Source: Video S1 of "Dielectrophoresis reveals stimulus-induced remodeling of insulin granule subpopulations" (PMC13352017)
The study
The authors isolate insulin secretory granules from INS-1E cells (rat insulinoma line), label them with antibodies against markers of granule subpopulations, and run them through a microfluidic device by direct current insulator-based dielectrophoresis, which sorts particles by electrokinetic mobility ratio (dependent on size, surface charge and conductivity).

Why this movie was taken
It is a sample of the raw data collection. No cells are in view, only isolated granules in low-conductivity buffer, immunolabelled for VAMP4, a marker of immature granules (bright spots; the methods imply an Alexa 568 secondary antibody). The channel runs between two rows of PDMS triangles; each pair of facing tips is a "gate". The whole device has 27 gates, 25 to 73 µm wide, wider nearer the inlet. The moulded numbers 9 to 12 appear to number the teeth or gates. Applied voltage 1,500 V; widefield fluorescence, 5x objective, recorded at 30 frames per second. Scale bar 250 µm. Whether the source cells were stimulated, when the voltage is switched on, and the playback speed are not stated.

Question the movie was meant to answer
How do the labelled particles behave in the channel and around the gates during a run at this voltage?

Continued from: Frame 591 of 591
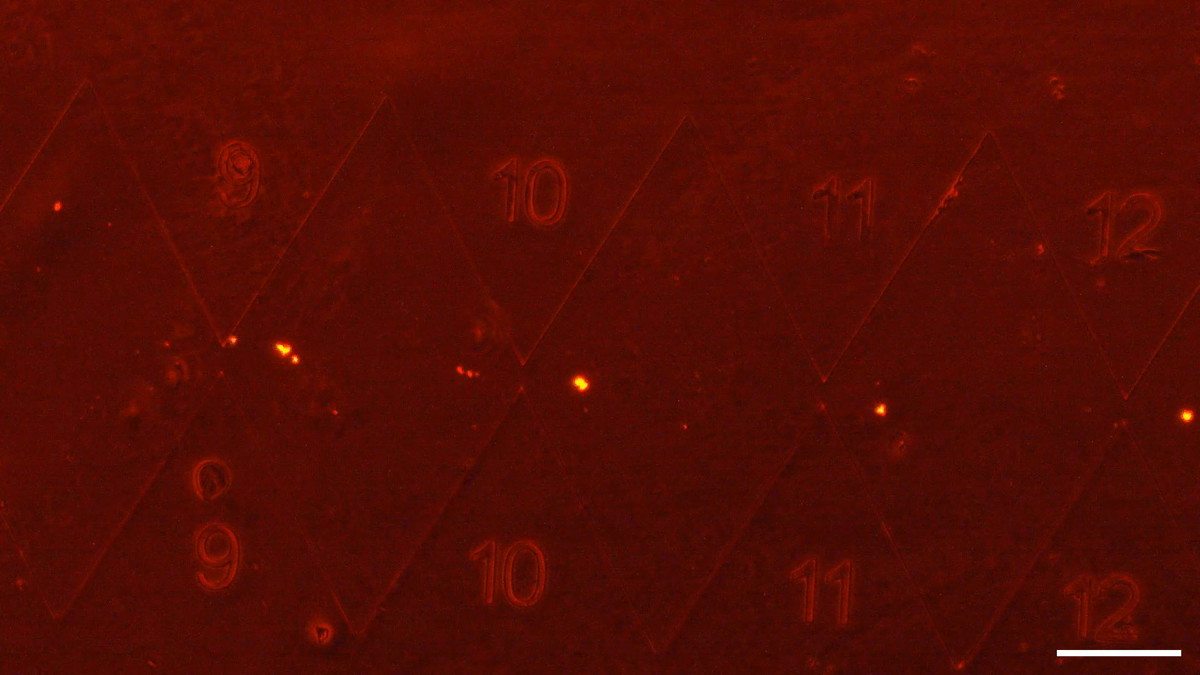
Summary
Isolated insulin granules, mostly seen as VAMP4-labelled aggregates, drift along the channel, and forces at the insulating tips can oppose that drift. Times assume 30 frames per second playback. Until about frame 120 (4 s), particles of all brightnesses drift slowly through the gates at similar speeds, without being held. At frames 120-123 all mobile particles accelerate together about fivefold, probably because the voltage is switched on or raised. Bright aggregates then stall just upstream of gates 9 (frame 137), 11 (about 141), 10 (about 155) and 12 (about 204), while many dimmer particles leak through. Some overshoot and return (gate 11 near 183, gate 12 near 200, gate 10 near 340), and held aggregates slide across the channel and join into single spots, as expected near a force balance. Held aggregates at several gates also shift together at frames 228 and 471, so small disturbances of the shared field or flow reach all of them. Holding lasts to frame 548 (18 s), when gates 9-12 release together, probably because the field falls. The aggregates coast until frame 591 (20 s) at nearly their pre-step speeds, probably on the same residual pressure flow.

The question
The movie answers partly. During the presumed high-field period, labelled particles travel through the pockets and either stop reversibly upstream of a gate or pass it. Capture shows in frames 139-217, most convincingly as the reversals at gates 11 and 12. Sustained holding shows in 291-513 and shared release in 548-561. Free passage before frame 120 and after release indicates that holding depends on the field. This resembles the published method, in which insulin vesicles gather at gates where dielectrophoresis balances electrokinetic drift (PMC11349295). However, the voltage timing is inferred, and nonlinear electrophoresis, argued to dominate trapping in related devices (PMC8227112), would look alike here. Single granules are unresolved, some particles are adherent (the group upstream of gate 10), and only four of 27 gates are seen. The movie therefore cannot give mobility ratios for granules or link holding to maturity.

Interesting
1. Bright aggregates that joined while held stay together after release (two spots at gate 12 in frame 191 leave as one), but dim companions come away from the clusters at gates 9 and 11. Holding may thus produce both true adhesion and loose, temporary association. Bivalent antibodies or sticky membranes could bind granules; fusion through VAMP4 is a weak explanation, since earlier work suggested it is not essential for immature granules to fuse (cited in PMC5094852). Confidence: moderate for adhesion of the cores, low for mechanism. Test: Fab labelling, protease treatment and electron microscopy of collected aggregates.

2. Dim particles often leak where bright aggregates stop, yet brightness predicts speed poorly. VAMP4-positive granules may differ in size or membrane charge as well as label density. Confidence: moderate for the difference, low for its cause. Test: disperse and size the granules, then co-label VAMP4 and proinsulin and track single particles at higher magnification.

3. Some particles remain fixed while others pass beside them, and one at gate 9 slips late. Damaged or protein-coated membranes may bind PDMS. Confidence: high for adhesion of the gate 10 group, low for the cause. Test: passivated channels, and intact versus osmotically lysed granules.

